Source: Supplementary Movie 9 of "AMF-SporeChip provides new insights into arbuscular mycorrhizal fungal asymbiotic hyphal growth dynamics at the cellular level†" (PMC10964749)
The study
The authors built a transparent PDMS-on-glass microfluidic device that traps spores of arbuscular mycorrhizal fungi and confines their hyphae to a single layer. They film spore germination and the growth of asymbiotic hyphae (growing without a host plant), including around physical obstacles and near other hyphae.

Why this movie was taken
It is part of the description of how hyphae behave near one another. It shows hyphae of Rhizophagus irregularis strain MUCL 43194 in the device, which is filled with liquid medium. Single panel, phase contrast, with no fluorescent marker; grey levels are phase contrast only. The paper describes hyphae with cell contents as phase-bright and emptied ones as phase-dark. One image every 20 min for 20 h 20 min; clock in hh:mm:ss. Scale bar 25 µm.

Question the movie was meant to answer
How do the hyphae grow relative to one another over time, and what, if anything, happens to them and their contents if they meet?

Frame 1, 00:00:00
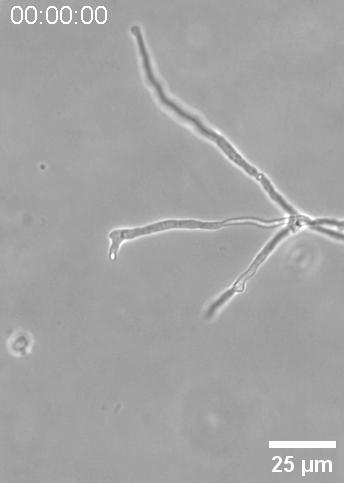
These are hyphae of an arbuscular mycorrhizal fungus living without a plant, so growth probably still draws on spore reserves, mainly lipid. In this fungal group the hyphae are largely coenocytic: nuclei, organelles and lipid droplets share one cytoplasm and stream through it. Each hypha lengthens only in its tip region, where turgor pushes young wall outward and secretory vesicles probably supply membrane and wall material; such vesicles are suggested in these fungi but not conclusively shown (PMC9938072). A branch that finds nothing to colonise can have its cytoplasm withdrawn and be sealed off by septa. Compatible hyphae can also fuse (anastomosis) and pool their contents. The movie asks whether neighbouring hyphae avoid, pass, touch or fuse, and what then happens to their cytoplasm.

At the start, three branches about 3–4 µm wide fan out from a crowded junction, where hyphae arriving from behind meet or cross. Their tips are well apart, with about 40 µm between the middle and lower ones. The middle hypha has turned sharply at its end into a narrow, bright-tipped outgrowth, probably a new or redirected apex, pointing into open medium. Its stretch near the junction is thinner and paler than the rest, and the lower branch is kinked midway. Contents therefore look uneven, but a single frame cannot show which tips are growing or whether any segment is emptying.

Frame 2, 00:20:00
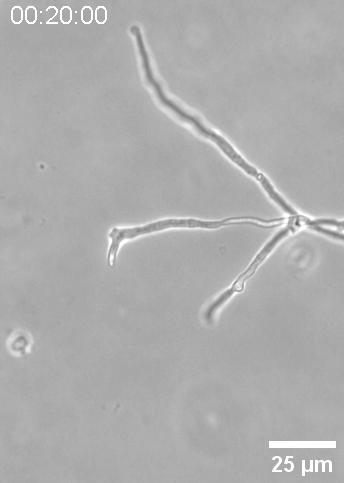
The middle hypha is extending through its narrow side outgrowth, which supports the earlier guess that this is an active apex. It lengthened by about 2 µm in 20 min, or roughly 0.1 µm/min, continuing away from the old axis. A bump about 1 µm high has also appeared on the blunt corner where the hypha turned, opposite the outgrowth. The hypha is therefore probably building wall at two new sites, while its original axis makes no headway. This is slow compared with the micron-per-minute rates known for vigorous mycorrhizal hyphae, perhaps because vesicle or cytoplasm supply is limited. The bright spot at the outgrowth's tip has become a longer bright streak, so refractile material, possibly lipid, probably spread or moved as it lengthened.

The lower branch also seems to have advanced by 1–2 µm, bending slightly, although its blurred tip makes that less certain. The upper tip has not moved measurably. The middle hypha's thin, pale stretch is unchanged, so there is no sign yet of spreading cytoplasmic withdrawal, and no branches have met.

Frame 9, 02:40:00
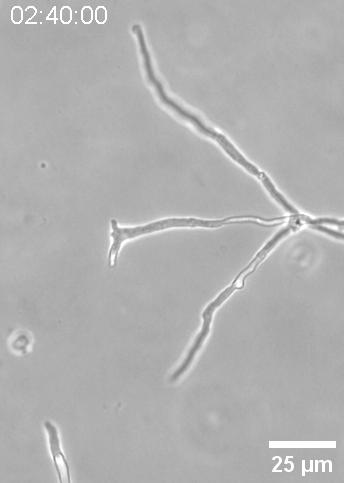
The lower branch is now the main site of growth near the junction. Its apex extended about 26 µm in 140 min (roughly 0.2 µm/min), fastest midway, when it reached about 0.25 µm/min. It rounded a second bend that then stayed fixed, as expected when only the tip adds wall and older wall is rigid. The pale waist and bright swelling behind it did not stop growth, so that stretch probably still conducts cytoplasm, although the apex could be using contents ahead of it.

The bump on the middle hypha's corner became a short second outgrowth, about 4 µm long, within 20 min. Both outgrowths had essentially stopped by about 01:00, leaving a forked end, possibly because apical supply failed.

A fourth hypha has entered from below, its tip appearing about 01:00 and advancing about 23 µm, speeding up late. Its grey apex emerged ahead of a bright segment, whose content is uncertain. It remains nearly 50 µm from the lower branch's tip, and neither shows clear turning toward the other. The upper tip remains static, and there is no new contact.

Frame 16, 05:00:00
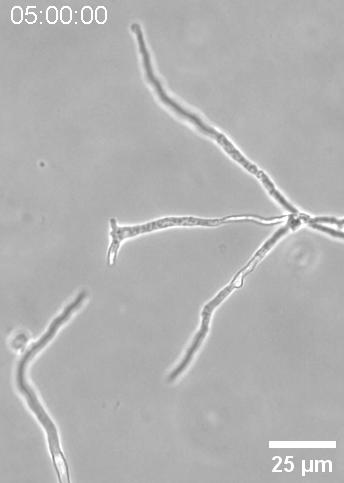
The fourth hypha is now the only clearly extending tip, and it has turned onto a course almost straight for the middle hypha's forked end. It added about 60 µm in 140 min: roughly 0.5 µm/min at first, about half that while turning, then 0.5 µm/min or more again. Turning probably meant re-siting its apical secretion zone. The bend formed several µm short of the round particle, which the hypha then passed alongside, so an obstacle effect is possible. Redirection toward a partner before contact is well supported in injured hyphae of related genera and only suggested in Rhizophagus (PMC9938072), and this path alone cannot prove it. About 15 µm now separates the tips.

The lower branch stopped at about 03:00 and the upper tip remains static. Since the fourth hypha grows faster in the same medium, their arrest probably reflects local supply or state. Around 04:20 all three arrested branches from the junction turned coarsely granular within a frame or two of one another, while the fourth stayed smooth as it grew. That contrast makes a focus change unlikely and points to vacuolation or regrouping of organelles in non-growing hyphae, perhaps set off by a shared change at the junction. None has emptied.

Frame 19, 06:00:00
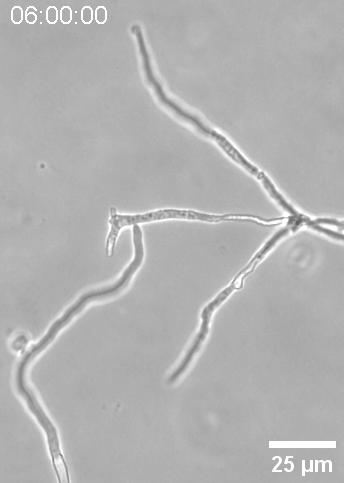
The fourth hypha has met the middle one, tip to side, and is pressing hard enough to move it. Its apex added about 35 µm this hour (0.5–0.7 µm/min), first veering below the fork and passing the narrow outgrowth's tip, then bending twice toward the flank just behind it. Its final course was therefore less direct than its heading at 05:00. Repeated steering that ends in contact strengthens the case for growth directed at a neighbour, perhaps by a secreted signal, but a wandering tip confined to one layer could also arrive by chance.

In the last 20 min the forked end was displaced about 5 µm away from the incoming tip while the junction held still, so turgor-driven extension probably bent the middle hypha. The apex came into sharp focus at the same level, supporting contact rather than crossing. A thin bright line still separates tip from flank.

Tip-to-side contact often precedes anastomosis in these fungi, but that requires wall dissolution and membrane fusion. Neither hypha shows transferred or emptied contents, so only touch is established.

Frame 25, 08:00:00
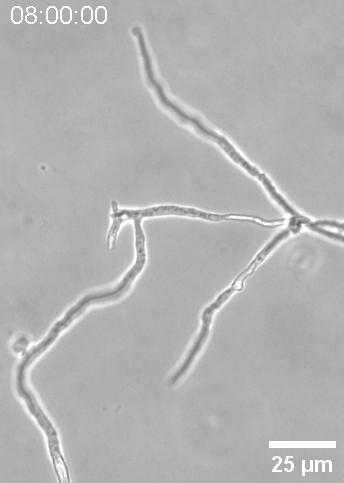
The fourth hypha has stopped growing on the middle one, and the two have probably begun to fuse. Its tip pushed the forked end a further 2–3 µm in the first 20 min, for nearly 8 µm in all, then stopped. The end did not spring back, as expected if the contact now holds it. The bright line between tip and flank was gone by 06:20, so no medium remained between the walls, and their outlines then joined in a T. That suggests tight adhesion and then local wall dissolution, but phase contrast cannot by itself show an open pore or membrane fusion.

The fourth hypha's cytoplasm, smooth during growth, turned granular at 06:40–07:00 both beside the contact and some 80–100 µm behind it. A change reaching both ends together, with no front spreading from the join, is more likely a response to growth arrest, such as vacuolation, than granules entering from the middle hypha.

In the last 20 min, the middle hypha's stub beyond the junction developed a bright, vacuole-like gap beside a dark clump, perhaps the start of local cytoplasmic withdrawal. The other tips remain arrested.

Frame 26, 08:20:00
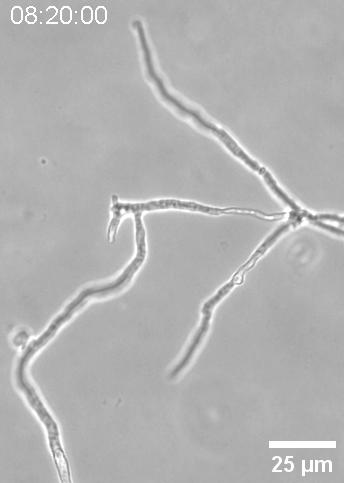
The joined hyphae are holding together with no tip extending, so any activity is now internal. Every hypha and the free particles moved about 2 µm together, which is sample drift rather than growth or pushing. The T-shaped join kept its form as the field moved, as expected if the fourth hypha's tip is firmly attached to the middle one. Granular cytoplasm lies on both sides of the join, but no front or change in fill shows transfer, so an open pore remains unproven.

The bright gap in the stub beyond the join is still present and as large as before, with dark material now spread wider around it. It is probably an enlarged vacuole pressing the stub's cytoplasm to one side, since the stub has not gone on to empty. The narrow outgrowth remains pale.

The middle hypha's thin stretch, evenly bright before, now has bright patches separated by greyer ones. Cytoplasm or vacuoles may be rearranging there, but the lower branch's waist also greyed, so a slight focus shift may contribute.

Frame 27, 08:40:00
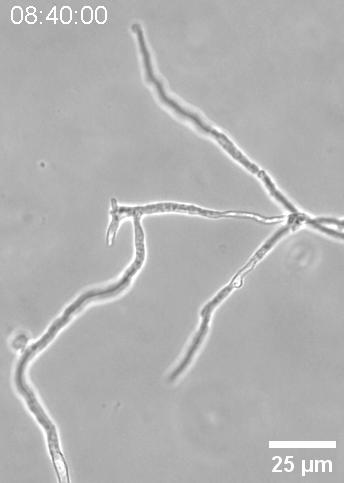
The joined hyphae remain in the same arrested state, with no tip extending and no net movement of contents visible across the join. All hyphae and the free particles shifted together by about 1 µm, so this is drift. The T-shaped join again kept its form, which fits firm attachment but does not show an open pore.

Granular cytoplasm still fills the middle hypha and the fourth hypha's end on both sides of the join, with no emptying front. If a pore has opened, exchange is either too balanced or too brief for 20 min sampling to reveal, or there is little pressure difference to drive flow.

The middle hypha's thin stretch has become more continuously bright again, so the patchiness I noted at 08:20 was probably a passing shift in contents or focus, not a lasting reorganisation. The stub beyond the join still holds dark material and has not emptied.

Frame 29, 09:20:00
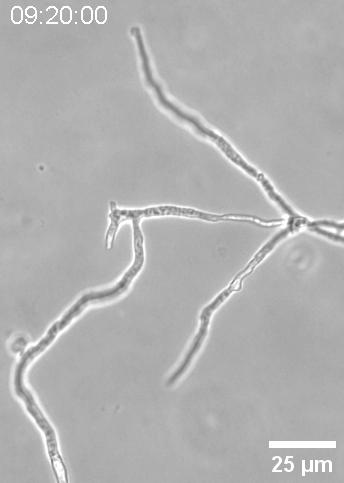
The joined hyphae remain arrested, but material in the stub is moving, and it gives the first hint of a lumen continuous through the join. No tip gained length: hyphae and free particles shifted together by about 1.5 µm, and the T-shaped join moved with them intact.

At 09:00 the stub's dark clump had spread to the join, and dark material curved round its inner corner into the fourth hypha's neck, where the flank wall should run if it were still whole. By 09:20 coarse dark grains lay in the middle hypha on the far side of the join. Contents have probably passed along the middle hypha, and perhaps partly into the fourth, although 20 min sampling cannot follow one grain and overlapping walls could mislead.

Just behind the join, the fourth hypha's fine granules have partly given way to elongated pale spaces bordered by darker strands, probably vacuoles enlarging or merging. Farther back, toward the round particle, its contents have become patchier. The lower branch's pale stretch seemed to lengthen at 09:00, but every hypha paled then, including the unjoined upper one, so focus probably explains it.

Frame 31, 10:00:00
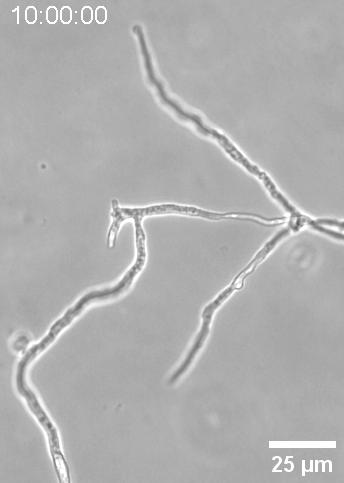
The network remains arrested, and its contents are still being rearranged without visible bulk transfer. Every tip kept its position relative to the junction; hyphae and particles again shifted together by about 1 µm, and the T-shaped join stayed intact.

Behind the join, the fourth hypha's elongated pale spaces have given way to fine granules again, so the vacuole enlargement I suggested at 09:20 was not lasting. Vacuoles may have fragmented or moved, or cytoplasm may have flowed back in. Similar granular contents now sit on both sides of the join, compatible with a shared cytoplasm but not proof of an open pore. Graininess is also clearer farther back, toward the round particle.

The upper hypha, which has no visible join to the fourth, also became more granular near its base, and its middle looks slightly wavier. Granulation can therefore accompany growth arrest without fusion, which weakens it as evidence of mixing. Waviness could mean falling turgor, but that stretch is out of focus. No segment has newly emptied.

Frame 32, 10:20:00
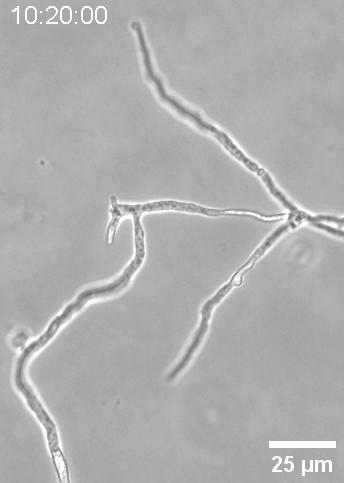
The hyphae remain arrested and joined, and their contents are still shifting locally and reversibly. All tips kept their positions relative to the junction as the field drifted about 1 µm, and the T-shaped join stayed intact.

In the fourth hypha just behind the join, the dense granules have thinned into scattered dark grains in a paler lumen. Granules there are therefore mobile on this timescale, probably through streaming or vacuole remodelling. Twenty-minute sampling cannot show whether any crossed the join, and the middle hypha has not visibly gained or lost contents.

The lower branch's pale stretch has become greyer toward the junction, so it is not progressing toward emptying. The small round, bright-edged body near the upper hypha's base, in place since the start, stands out a little more clearly now; its fixed site suggests a bulge of the hypha or a vacuole or lipid droplet held against the wall. The upper hypha's middle looks smoother again, so the possible turgor loss I raised at 10:00 is not supported.

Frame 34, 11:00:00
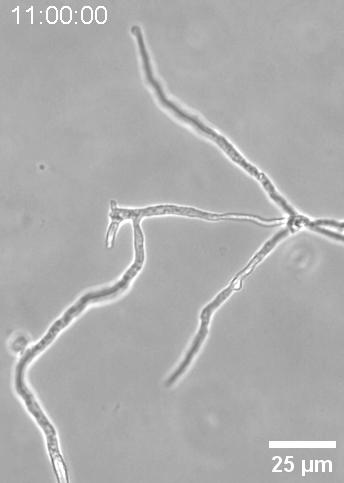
The joined hyphae remain arrested, with small internal shifts but no sign of one draining into the other, while the lower branch may be stirring. Its apex had moved about 1 µm relative to the junction by 11:00, barely more than the measuring error but the first advance in nearly eight hours. Every other tip kept its place while the field drifted about 1.5 µm, and the T-shaped join moved intact.

Behind the join, the fourth hypha's scattered grains have become fainter, leaving a paler, smoother lumen. Granules may have moved away or vacuoles may have enlarged, but the middle hypha shows no matching gain that would point to transfer.

The middle hypha's thin stretch lost its brightest patches and is now more evenly grey, while the fourth hypha's bright rear segment hardly changed. Contents may have evened out along the thin stretch, though similar passing changes there have come with focus.

The upper hypha's round body stayed at the same site, though less distinct by the end. It is therefore probably held in place, perhaps as a vacuole or droplet against the wall, rather than carried by streaming.

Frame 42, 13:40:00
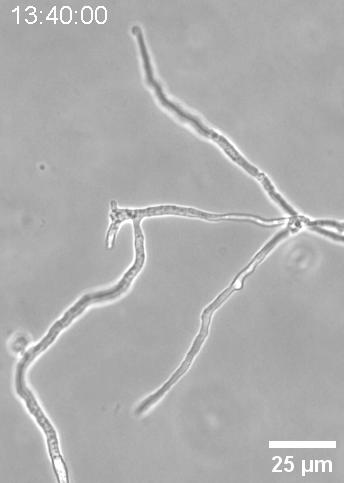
The lower branch has restarted growth after nearly eight hours of arrest, so its apex had stayed viable. It crept forward only about 2 µm until 12:20, then accelerated to roughly 0.2 µm/min and gained about 16 µm in all. That is close to its earlier rate, which suggests the apical secretion machinery reassembled at the same tip. It now curves outward, toward the fourth hypha's rear, but more than 30 µm separates them, so attraction cannot be inferred.

As growth sped up, at 12:40–13:20, the lumen beyond the swelling lost its dark granularity and became smoother and paler, and this clearing then spread toward the tip, with darker material remaining at the apex. Other hyphae did not clear at that moment, so focus is unlikely to explain it. Fresh cytoplasm may have flowed in, or vacuoles may have enlarged and pushed cytoplasm forward; either fits renewed supply better than withdrawal.

The T-shaped join persists and the other tips remain arrested. Contents pooled through fusion could have fuelled the restart, but no transfer into this branch is visible and the delay makes that link speculative.

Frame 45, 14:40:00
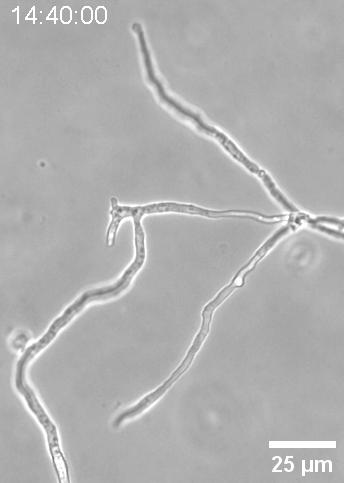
The lower branch is still growing from its own apex and is closing on the fourth hypha's rear. It gained about 10 µm in the hour (roughly 0.17 µm/min) and perhaps slowed in the last 20 min. The gap has narrowed from more than 30 to about 20–25 µm as the tip continues its gentle outward curve. That course could take it into a hypha already joined to the middle one, but with no sharp turn yet, attraction and a chance meeting are equally possible.

Behind the tip, the smooth, pale lumen has lengthened while darker contents stay near the apex. This suggests cytoplasm is carried forward with the tip as vacuoles probably fill the older part, sparing a small cytoplasmic supply.

The T-shaped join persists and the other tips remain static. The middle hypha's thin stretch briefly became beaded with bright patches, then evened out, so contents still shift locally without visible net transfer. The upper hypha's round body stayed in place.

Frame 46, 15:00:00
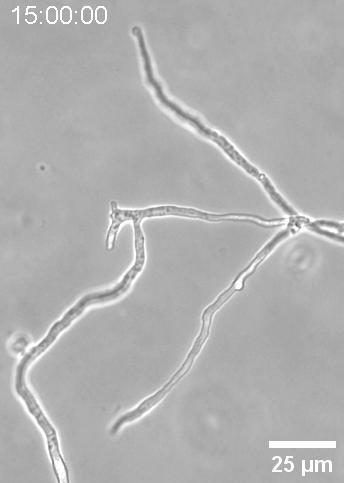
The lower branch is still growing, but it has slowed and begun to turn. After about 1.3 µm of shared drift is discounted, its apex gained only about 2 µm in 20 min (roughly 0.1 µm/min), which supports the slowing suspected at 14:40. The newest part bends away from the direct line toward the fourth hypha's rear, so the roughly 20 µm gap barely closed. The apical secretion zone has probably shifted sideways. That weakens the case for attraction, although the fourth hypha also wandered before making contact. Dark contents remain packed behind the tip, with the pale lumen following, so the apex still appears supplied.

At the crowded junction, a finger-like body pointing back toward the arriving hyphae has become more distinct. It could be a small new branch, but a focus change or an existing structure could look the same.

The T-shaped join persists and the other tips remain arrested. The middle hypha's bright patches near the junction have evened out again, without sign of transfer or emptying.

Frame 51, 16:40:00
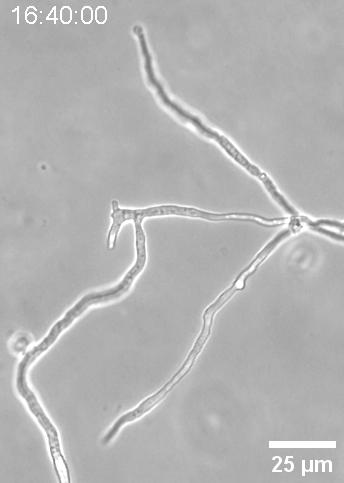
The lower branch is running out of growth again, this time while still well supplied with contents at its tip. It added about 5 µm along its bent course up to 16:00 (roughly 0.08 µm/min, well below its earlier 0.2), then almost nothing. Dark cytoplasm still fills the apex and the pale, probably vacuolated lumen stays behind it, so this looks more like apical secretion or turgor dropping off than the tip emptying. The gap to the fourth hypha's rear narrowed to about 16 µm. Slowing short of contact, without turning into the neighbour, gives no support for attraction; its first arrest and restart show that a pause need not be final.

The contents of the joined pair are still mobile. Dark grains gathered at the join at 15:20 and pale and dark streaks lay across its opening at 16:00–16:40, with no line where the flank wall once ran, while the stub's coarse grains became fewer. This favours an open lumen, though no direction or net transfer can be read. Granules in the fourth hypha near the round particle coarsened around 15:20–15:40, then thinned.

The finger-like body at the crowded junction did not lengthen and is now less distinct, so it was probably not a new branch.

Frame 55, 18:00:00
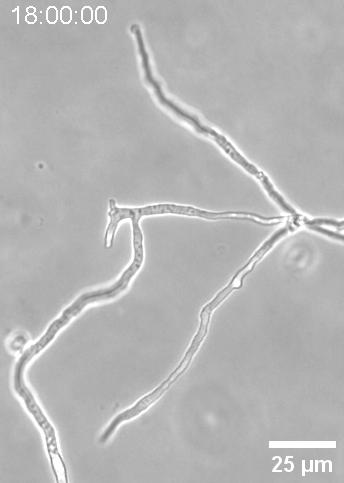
The network has settled back into arrest, with the lower branch now fully stopped, while material is sitting in the opening of the T-shaped join. Once drift is discounted, the lower apex gained no measurable length in 80 min, leaving the gap to the fourth hypha's rear at about 16 µm. The tip still holds dark cytoplasm ahead of the pale lumen, so the branch remains filled and the stop looks like a pause in apical secretion or drive, without contact.

At 17:20 a compact dark grain, about 1 µm across, lay in the mouth of the fourth hypha, on the line the middle hypha's flank wall would follow. By 17:40 a similar grain lay just inside the middle hypha beside the join. An organelle there is hard to explain if the wall is intact, so this is strong, though still indirect, evidence for an open pore. Whether it was the same grain, and which way it moved, cannot be told.

The fourth hypha is still reshuffling its contents: granules near the round particle shifted, and bright, vacuole-like bodies among dark grains became clearer beside its bright rear segment. Neither partner has emptied nearly twelve hours after the join formed.

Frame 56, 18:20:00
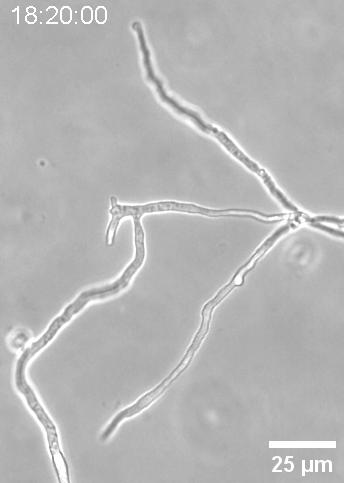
The network stays arrested and joined, with only small changes in its contents. Every tip kept its place once about 1 µm of shared drift is discounted, including the lower branch's, so its second pause continues with dark cytoplasm still packed at the apex.

In the upper hypha, which has no visible join to the fourth, a small dark clump shows midway, just where the hypha leaves the plane of focus. Dark patches have appeared near this place before, so it is more likely focus acting on a standing feature than newly gathered cytoplasm. The round body remains held in place.

The middle hypha's grains beside the T-shaped join look sparser and its lumen slightly paler, and its thin stretch lost its bright patches. All the other hyphae, joined or not, paled a little at the same time, so part of this is probably focus. The dark grains seen at the join at 18:00 are no longer distinct, and nothing marks a matching gain in the fourth hypha, so this step shows no direction of flow.

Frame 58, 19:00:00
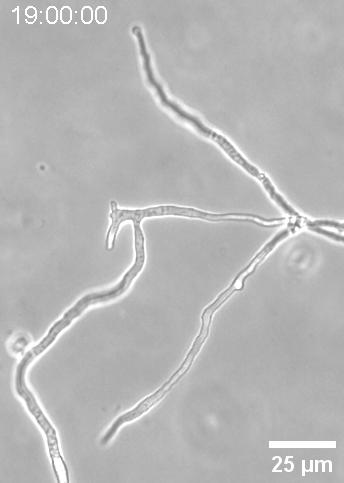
The network stays arrested and joined, with no lasting change in its contents. No tip, including the lower branch's, gained length once about 1.6 µm of shared drift is discounted. Dark cytoplasm still fills the lower branch's apex, so its second pause has now lasted well over two hours without withdrawal.

The middle hypha's lumen beside the T-shaped join looked darker at 18:40 and paler again at 19:00, but every hypha did the same, including the unjoined upper and lower ones. The flicker is therefore probably a focus or illumination change, not organelles moving back and forth. The stub beyond the join now looks finely granular, without the coarse dark grains it held for many hours, which may have dispersed into the joined hyphae or changed in place. A few grains became clearer in the fourth hypha near the round particle. No net flow across the intact join is shown.

The upper hypha's mid-length clump faded, then reappeared near the same place as short dark bars, as expected of a fixed feature whose visibility varies with focus.

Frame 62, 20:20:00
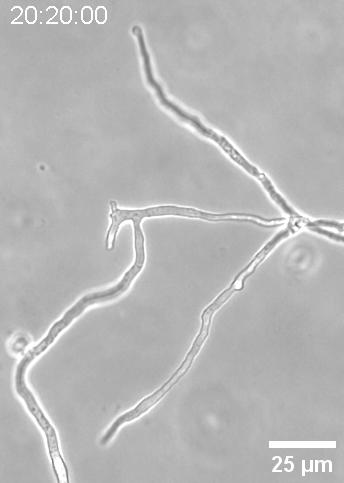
The network ends the movie arrested but still filled. No tip gained measurable length in these 80 min. The lower branch's second pause has lasted about four hours, yet dark cytoplasm still occupies its apex, about 16 µm from the fourth hypha.

The middle hypha beside the join became smoother from 19:40, and the stub stays free of coarse dark grains, so contents on that side are now finer and more even. They may have dispersed through the joined hyphae, but settling or vacuole change in place would look similar.

In the upper hypha, the stretch beyond the round body became coarser, with small bright spots among dark grains from about 19:20 onward. Small vacuoles or lipid droplets may be becoming more distinct there, though focus may contribute. Because this hypha has no visible join to the fourth, fusion is not needed to explain such change.

Coarse grains in the fourth hypha near the round particle stood out around 19:20–19:40, then faded. The T-shaped join has persisted for about 14 hours without either partner emptying. Lasting attachment, the lost boundary and the grains seen in its opening make anastomosis with an open pore very likely, though net exchange of cytoplasm is not measured.

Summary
These *Rhizophagus irregularis* hyphae lengthen only at their tips, probably on spore reserves, while older walls keep their shape. At 00:00 three branches spread from a crowded junction. The upper one never lengthened. The middle one extended a narrow outgrowth and a second stub, and stopped by about 01:00. The lower branch grew about 28 µm, arresting at 03:00. Around 04:20 all three turned granular almost together. A fourth hypha entered at 01:00, growing at up to 0.5–0.7 µm/min. It touched the middle hypha's flank by 06:00, pushed it nearly 8 µm, and stopped. By 06:20 the bright line between them was gone, leaving a T-shaped join that lasted to the end. The fourth hypha then turned granular along its length. The lower branch crept from about 11:00, grew fast from 12:20 as its lumen cleared behind dark apical cytoplasm, probably by vacuolation, slowed after 15:00 and stopped by about 16:40. Dark grains in the stub and at the join moved for hours, then disappeared. No main hypha emptied.

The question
The movie answers much of this. Hyphae extend one or two at a time, pause and turn. Between 05:00 and 06:00 one steered into a neighbour's flank, but a single encounter cannot separate attraction from chance. The lower branch stopped about 16 µm from the fourth hypha without contact (16:40–20:20). Contact, pushing and lasting attachment are clear. An open pore is very likely: no wall line crosses the join, dark material rounded its corner at 09:00, and a grain lay in its mouth at 17:20. The study's caption likewise describes tip-to-side anastomosis with contents fluctuating between both hyphae. No net transfer or direction is visible here, whereas another movie of the study shows contents changing along a whole fused hypha. Granularity does not prove mixing: the unjoined upper hypha turned granular before contact, and the fourth did so at both ends at once. Many small changes in brightness were shared by all hyphae, so are probably focus.

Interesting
1. The lower branch restarted at the same tip after nearly eight hours of arrest, about five hours after the join formed. Arrest is therefore reversible (confident). Fuelling by pooled contents is speculative. Cutting the fourth hypha by laser after joining, or following a vital dye or photobleached lipid stain across the join, would test it.

2. The incoming tip displaced the middle hypha by nearly 8 µm before growth stopped. Contact force is likely; whether pressing aids adhesion or fusion is a guess. Flexible PDMS pillars could measure the force, and changing medium osmolarity could show whether lower turgor reduces fusion.

3. The fourth hypha passed the middle hypha's narrow outgrowth and joined the filled flank behind it. Older wall may offer a fusion-competent site, or a signal may come from there (low confidence, one event). Many tracked encounters, compared with simulated random paths and with incompatible strains, would show whether flanks are preferred; wall and membrane dyes could reveal where fusion machinery gathers.

